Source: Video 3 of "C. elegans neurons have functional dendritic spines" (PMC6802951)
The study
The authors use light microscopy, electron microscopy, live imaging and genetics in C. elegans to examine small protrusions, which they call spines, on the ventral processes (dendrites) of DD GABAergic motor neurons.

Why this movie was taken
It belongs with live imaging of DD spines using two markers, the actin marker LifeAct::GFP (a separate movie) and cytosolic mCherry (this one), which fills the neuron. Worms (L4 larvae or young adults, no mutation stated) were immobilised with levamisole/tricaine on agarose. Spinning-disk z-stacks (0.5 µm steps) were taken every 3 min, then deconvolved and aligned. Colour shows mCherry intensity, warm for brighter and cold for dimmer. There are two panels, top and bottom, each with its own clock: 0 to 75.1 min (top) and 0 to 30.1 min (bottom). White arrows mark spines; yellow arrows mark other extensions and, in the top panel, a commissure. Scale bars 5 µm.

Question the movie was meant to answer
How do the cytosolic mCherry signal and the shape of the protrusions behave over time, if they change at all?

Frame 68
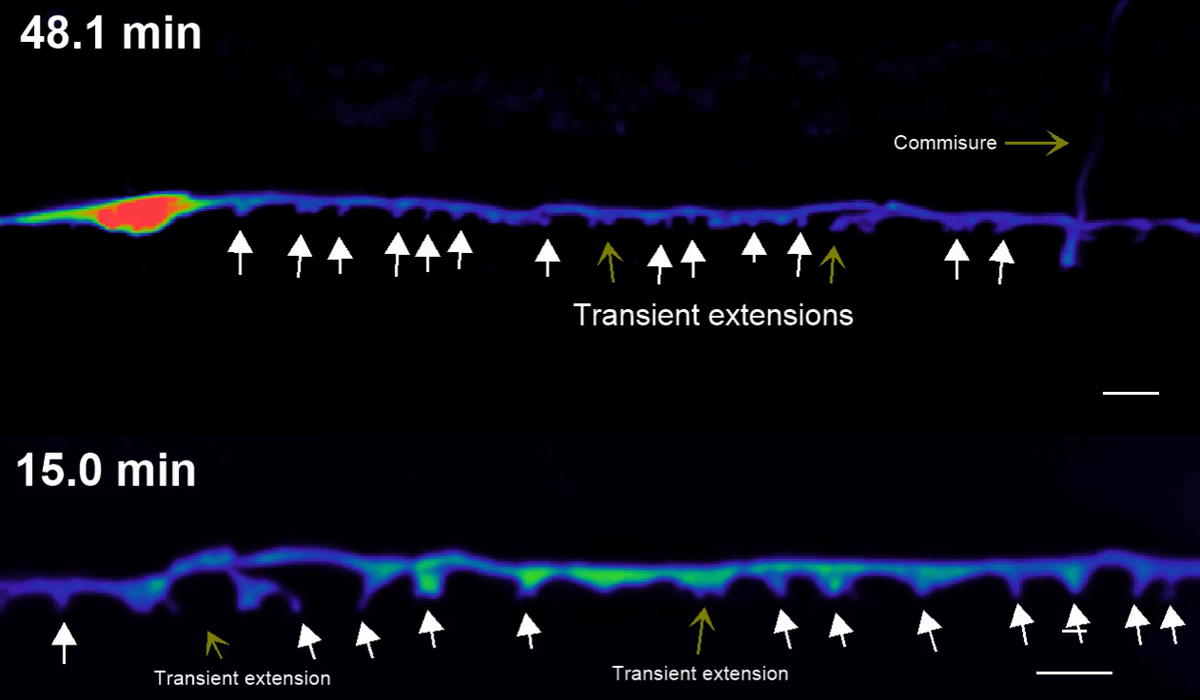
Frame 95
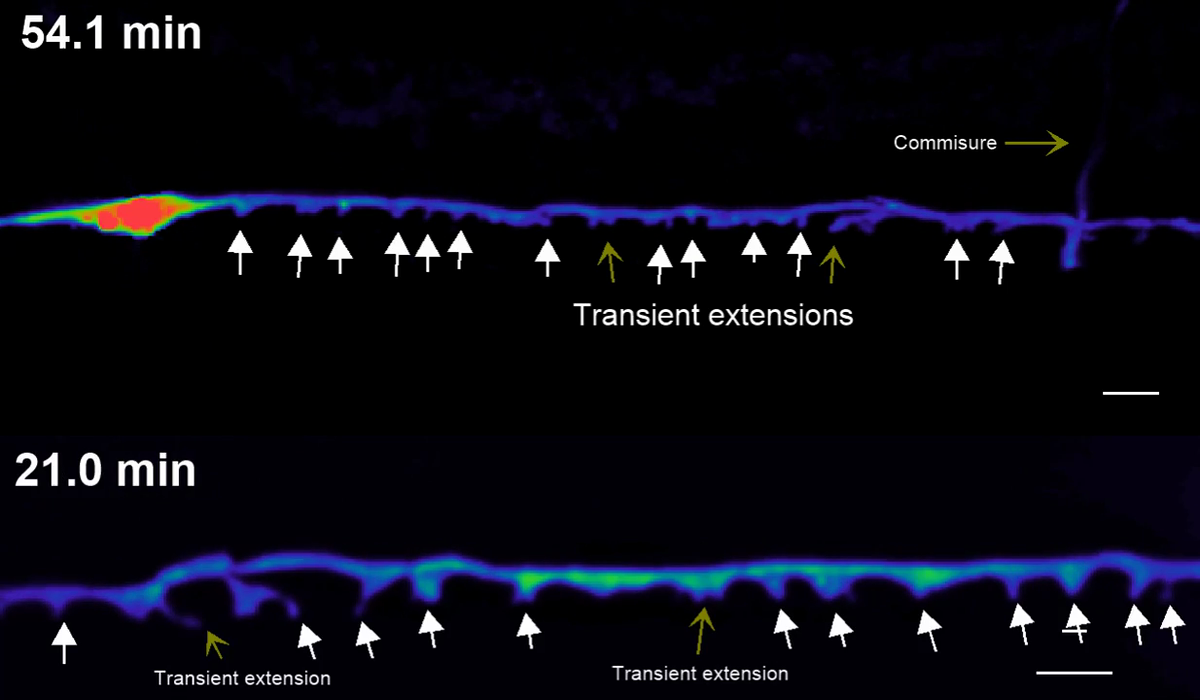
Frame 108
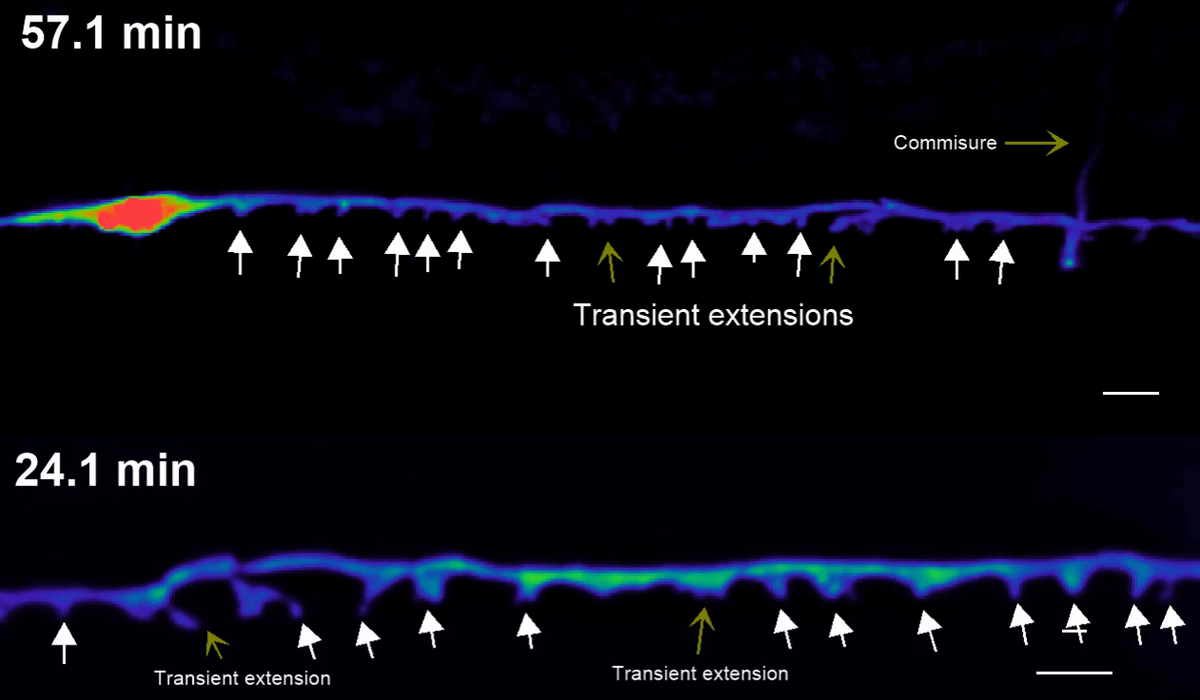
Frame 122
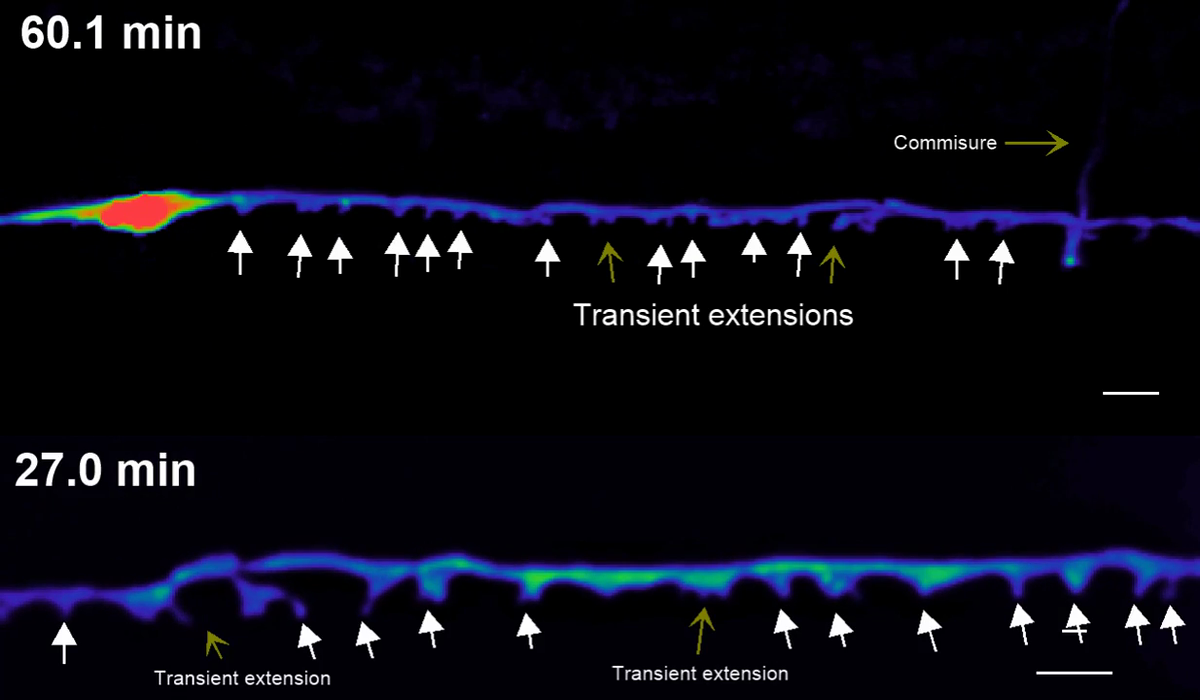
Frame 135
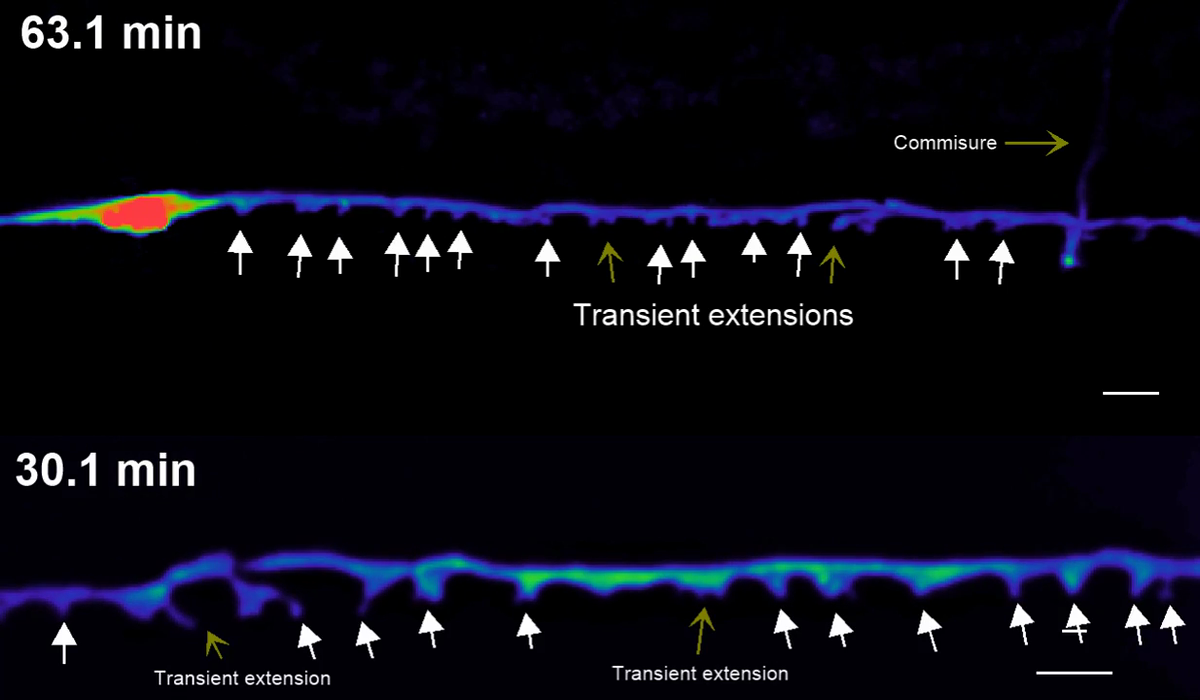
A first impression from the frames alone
A faint stub bursts into a long process, then its outer part fills, thins and refills every 3 min. Seen: a faint stub is present near the bend from the start. It lengthens from about 1.5 to 3.3 µm between 18 and 21 min, thickens by 24 min, thins and draws back by about 0.8 µm at 27 min, and refills at 30 min. The arrowed spines and the older curved process nearby keep their outlines. Inference: this site was already marked before growth, and the process may cycle between protrusion, cytoplasmic filling and partial collapse without leaving the dendrite. Filling and length change separately at 24 min, when the tip holds but the outer part thickens, which suggests cytoplasm follows the actin core with a delay. Because sampling is every 3 min, the real cycle could be much faster. The bend shifts by about 0.3 µm at 21 min, so focus may exaggerate the changes.

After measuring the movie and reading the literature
Nerve-cell stub shoots out, then brightens, then shrinks
In a living worm, one faint stub on a nerve-cell branch doubled its length within three minutes, became brighter and wider in the next image and then partly drew back, but tissue moved at the same moments and the movie cannot show that its filling lags behind an actin core.

Two tests that the story needs cannot be run on these files: length in the raw z-stacks, and both markers in one neuron. Everything below is from projected, deconvolved, pseudo-coloured images.

The description is right for the one process it concerns. A dim stub at a bend of the lower dendrite is present from the first image, shortens from 1.9 to about 1.45 µm, and reaches 3.0 µm at 21 min. At 24 min the tip is in the same column while summed signal has doubled and the process is wider. At 27 min 60% of the signal and 0.6 µm of length are gone; at 30 min part returns. Three intensity measures agree. The neighbouring bulb varies by 7.5% and the shaft width is steady, but another fine process drifts upward by about twofold. One thinning and one refilling, sampled every 3 min, are not a cycle.

Some measurements go against a purely biological reading. The bend shifts at exactly 21 min, and tissue beside it jumps at 27 min. In the upper neuron, two arrowed extensions about 19 µm apart are long at the same two time points. The rest of that dendrite hardly changes there, so gross movement is not evident, yet a small roll in depth remains possible. I give movement about 25%.

The other movies narrow the claim. In Video 2, with the actin marker, one arrowed extension grows from 0.8 to 1.4 µm, stays there for three images while its signal doubles, reaches 1.7 µm, falls back and re-extends at 45 min. Signal rising after length is thus seen in 2 of 5 arrowed extensions; the two upper ones in Video 3 lack it, and one is too small. Because the actin signal rises late as well, 'cytoplasm follows the actin core' gains no support. It is not refuted: LifeAct fluctuates strongly in neighbouring spines, and width in Video 2 hardly grows. In mouse neurons EGFP is described as uniformly cytosolic while dendritic filopodia move.

The paper arrows this process and reports such extensions in 11 of 25 movies, retracting within minutes. Its plots follow spines, and its other spine figures are static or show a different branch. Nearest outside work has pre-marked outgrowth sites in worm PVD dendrites and re-extension of growth-cone filopodia. What remains new is the order of length and signal in two extensions: a small lead for fast two-colour imaging.

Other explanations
(1) Tissue movement, roll or tilt changes how much of a fixed process is imaged: about 25% as the main cause. For: bend moves at exactly 21 min and local tissue jumps at 27 min; in the upper panel both arrowed extensions, about 19 µm apart, are long at the same two time points, 39.1 and 66.1 min, which a small roll could give. Against: at those two points the rest of the upper dendrite outline and its xy position barely change, mostly under 0.1 µm; below, the bulb and shaft keep peak and width, and the bend does not move in y between 24 and 27 min while 60% of signal goes. z is untested. (2) Cytoplasm follows actin with delay: about 10%; no direct test; cytosolic EGFP is described as uniform in mouse dendritic filopodia during protrusion and retraction. (3) Display or overlay artefact: under 3%. (4) Anaesthetic or light stress: about 5%; no control in these files. (5) Deconvolution exaggerates the brightness of a dim thin object: likely contributor, not to the tip advance. Mechanism shares overlap with the main explanation, so figures do not sum to 100.

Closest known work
Nearest: PMC6802951 (source; passages opened): same process, named as a transient extension. Left over: the stub and the order of length and signal, in 2 extensions. PMC9998662 (passages opened): mouse cortical dendritic filopodia with LifeAct and EGFP at 5 s, protrusion and retraction measured, EGFP uniformly cytosolic; culture, 5-min movies. PMC8290545 (passages opened): worm PVD dendrites, swellings precede filopodia, rapid growth and pause; there swelling comes first, in developmental branching. PMC11006392 (passages opened): Xenopus growth-cone filopodia stall and re-extend; 57 of 202 had protrusion events (initiation or re-extension). PMC4617280 (passages opened): Xenopus spines change shape back and forth over 30-60 min. PMC4381785 (not opened; abstract): actin patches seed dendritic filopodia.

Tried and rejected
Threshold 35 missed the process at 6.1 min. Fixed-box control on the second fine process included shaft and was replaced. First top-panel crop missed the dendrite; redone. First Video 2 measures were unreliable: RGB one followed shaft drift, the next set the base 7 px too high and clipped the 21-min tip at the box edge; both are replaced by a check. My earlier reading that Video 2 shows thickening is dropped, since width hardly grows. Second lower extension: the lowest-row measure hit the box edge, only the sum is usable. Top clock jumps from 0 to 36.1 min, so its first change cannot be timed. No period testable with 11 points.

